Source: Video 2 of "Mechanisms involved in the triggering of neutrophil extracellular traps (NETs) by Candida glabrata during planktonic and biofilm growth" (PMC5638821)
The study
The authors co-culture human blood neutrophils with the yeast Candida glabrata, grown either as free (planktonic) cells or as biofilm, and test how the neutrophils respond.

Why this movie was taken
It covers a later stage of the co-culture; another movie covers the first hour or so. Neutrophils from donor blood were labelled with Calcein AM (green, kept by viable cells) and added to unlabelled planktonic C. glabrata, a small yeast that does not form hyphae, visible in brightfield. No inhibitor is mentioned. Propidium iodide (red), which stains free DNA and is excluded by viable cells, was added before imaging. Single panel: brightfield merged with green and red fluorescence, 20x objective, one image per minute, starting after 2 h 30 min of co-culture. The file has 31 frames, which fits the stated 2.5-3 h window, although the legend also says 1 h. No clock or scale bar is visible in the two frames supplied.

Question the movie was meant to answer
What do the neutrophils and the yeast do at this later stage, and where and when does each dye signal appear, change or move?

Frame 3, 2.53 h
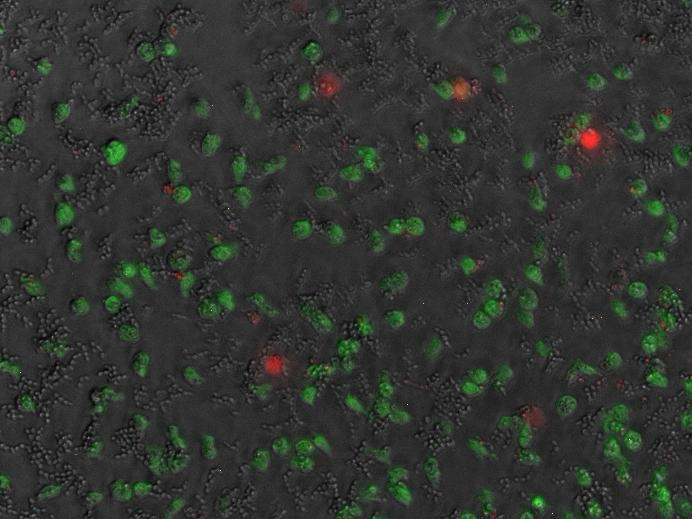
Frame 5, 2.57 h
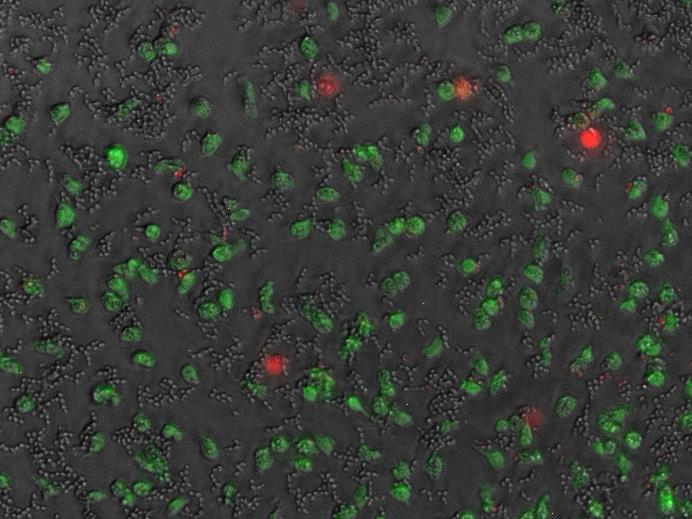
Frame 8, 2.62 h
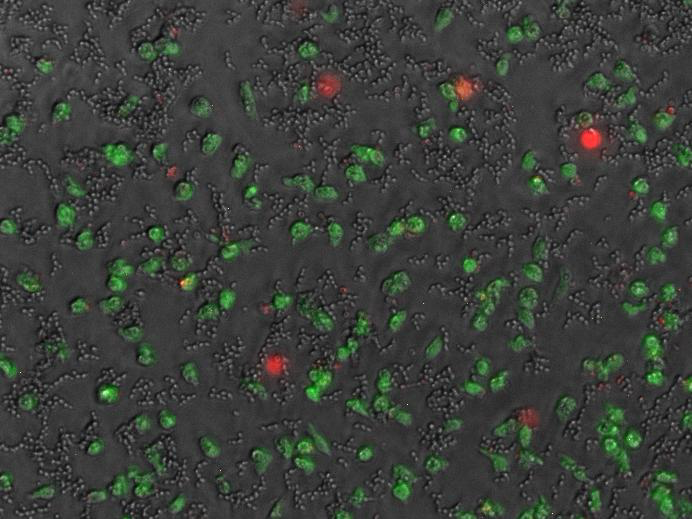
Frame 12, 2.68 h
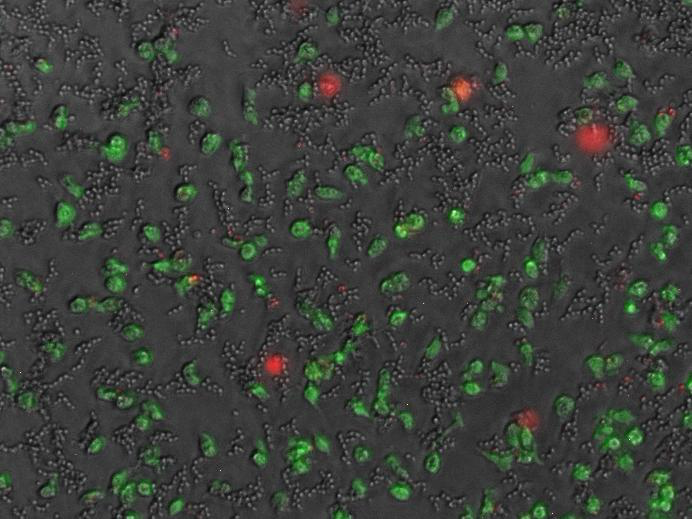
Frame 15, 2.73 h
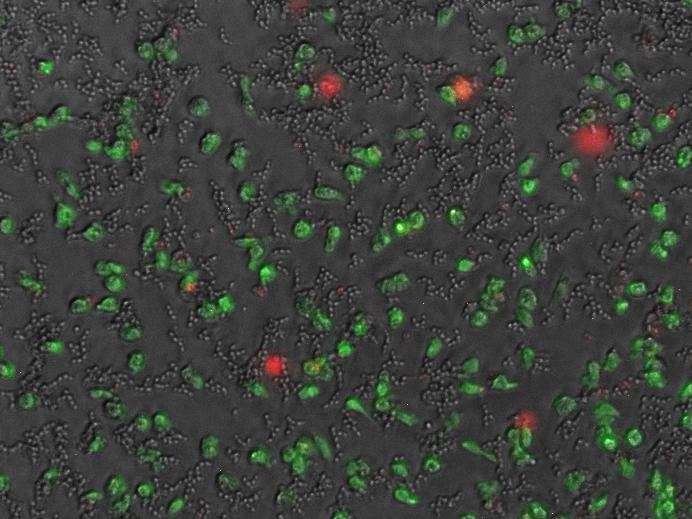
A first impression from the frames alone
Dead neutrophil's chromatin expands abruptly, within one minute, after it was already permeable. Seen: from 2.62 to 2.63 h the compact DNA mass becomes about 1.4 times as wide, paler and soft-edged, then stays so to 3.00 h. My earlier reading puts the total signal rise below a tenth. The other dead bodies do not blur at that moment. Known: in NETosis swelling chromatin can be held by a membrane until it ruptures. Inference: stained but still confined chromatin broke its last barrier, so propidium iodide entry and chromatin release would be separate steps. The dense core may be saturated in the merge, so conservation of signal is uncertain. Nuclear lysis after another death, or the cell lifting off the substrate, is also possible.

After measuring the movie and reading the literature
One dead neutrophil's stained DNA suddenly widens
In one of five dead neutrophils in one movie, DNA that was already stained stayed a compact ball for eight frames, then widened about 1.4-fold within a single one-minute interval while the total stain hardly changed.

One of five dead neutrophils in this movie shows a sudden event, and only once. What caused it could not be tested: there is no z-stack, membrane marker, NET stain or second movie with propidium iodide.

The cell, upper right, is already full of propidium iodide and without calcein when the movie starts. For eight frames its DNA is a round ball about as wide as a living neutrophil, with a faint wider halo. Between 2.62 and 2.63 h the ball becomes 1.38 times as wide and paler; it creeps to about 1.6 times by 3.00 h.

The change is real. Field sharpness and position hold, and the other four bodies show no step. Video 3 shows it too, but is the same data. The core was clipped beforehand (104 pixels); after a model correction, total dye rises about 5%, so stained DNA was spread rather than added.

Spread, or out of focus? The evidence is divided. Whole-image fits do not favour expansion: elliptical blur fits best and plain blur equally well. Late edges are as wide as blurred ones. The edge at the step favours expansion: blur to the same peak predicts a 7 px edge at 12.0-12.5 px radius, while the body has a 4.8-6.5 px edge at 12.2-14.2 px, near what a 1.4-fold enlargement predicts. The body also elongated, stayed in place and kept growing. I put expansion at about 78%, lift or tilt at about 18%.

The rest is inference. Something that admitted dye but held chromatin may have failed. As the ball was already cell-sized, plasma membrane or cortex is at least as good a candidate as the nuclear envelope. Late necrotic lysis explains it about as well as NETosis, and a touching live neutrophil could be the trigger.

The paper says haloed, dye-positive cells suggest NET release, and Supplementary Fig. 5 shows this cell before the step; the passages read do not describe the step. Figures 1, 2 and 5 show bulk, fixed or inhibitor data. The nearest paper opened, PMC5423591, already reports dye entry before slow DNA leakage with ionomycin; chromatin held, then freed at rupture, is established (PMC6138659); abrupt discharge is known in protein-free medium (PMC7387414). A key staging paper could not be opened. What is left is a single example, with yeast, of permeability first and a one-minute step at least seven minutes later: a lead, not a mechanism.

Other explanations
1. The body alone lifted or tilted out of focus (about 18%). For: soft edge, conserved total, blur fits as good as or better than expansion, late edges as wide as blurred ones. Against: at the step itself the edge is too sharp for its new radius; elongation, fixed position, continued growth, nearby yeast in focus.
2. Non-NET secondary necrosis or nuclear lysis (about 40%, within expansion). For: PI-positive and calcein-negative from frame 1 (core green about 2); sudden chromatin discharge after unrelated lysis is published (PMC7387414). Against: nothing measured here.
3. Pushing or pulling by the adjacent calcein-positive neutrophil as trigger (about 15%, within expansion). For: it touches the upper-left side and changes shape in frames 5-9. Against: no DNA streaming toward it.
4. Display, saturation or stage artefact (under 2%). For: clipped core. Against: field and other bodies unchanged; same step in differently scaled Video 3.
5. New PI entry or DNA exposure as the main event (about 3%). Against: total changes by about 5-8% only.

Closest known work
Nearest: PMC5423591 (opened by passages). Ionomycin makes neutrophil membranes porous and nuclei PI-positive within 15 min, and DNA then slowly leaks out. Same: PI entry precedes DNA extrusion, so the separation proposed in the lead is already known. Differs: slow leak, other stimulus. Left as new: a step within one minute, in one cell with yeast.
PMC6138659 (opened by passages): with PMA, LPS or ionophore, chromatin swells to the cell membrane, waits, then the membrane ruptures and the NET is released; PI was used to prove rupture. Same: chromatin held then freed. Differs: here PI was in at least 8 frames before the step.
PMC10418979 (opened by passages): fixed-time 'shoot' and 'cloud' ejection, described as explosive. Same: cloud around the cell. Differs: no live permeability sequence in the passages read.
PMC7387414 (opened by passages): chromatin, about 10-fold enlarged and keeping nuclear shape, discharged within seconds in protein-free medium. Same: abrupt, shape-keeping. Differs: trigger, much larger enlargement.
PMC5021349 (opened by passages): same group, C. albicans, calcein/PI time-lapse; no such step in the passages found.
PMC7132277 (Thiam 2020): requested, not in the open collection, so its staging was not checked and may already contain this.

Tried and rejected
Global focus, drift and duplicate-frame checks: nothing at frames 8-9. Apparent late broadening of body C at a fixed centre became a gradual 250 to about 300 px once tracked, so no second step. Whole-image fits did not favour expansion; the edge-radius/width test was run afterwards, so it is a post hoc discriminator. Video 3 gave no unclipped measurement because its core is more saturated. Pre-step swelling (about 250 to 300 px) not claimed, since clipping also enlarges half-maximum area. A flattened upper side as evidence of confinement was dropped: it was there before the step. Local brightfield change downgraded because of compression bleed.

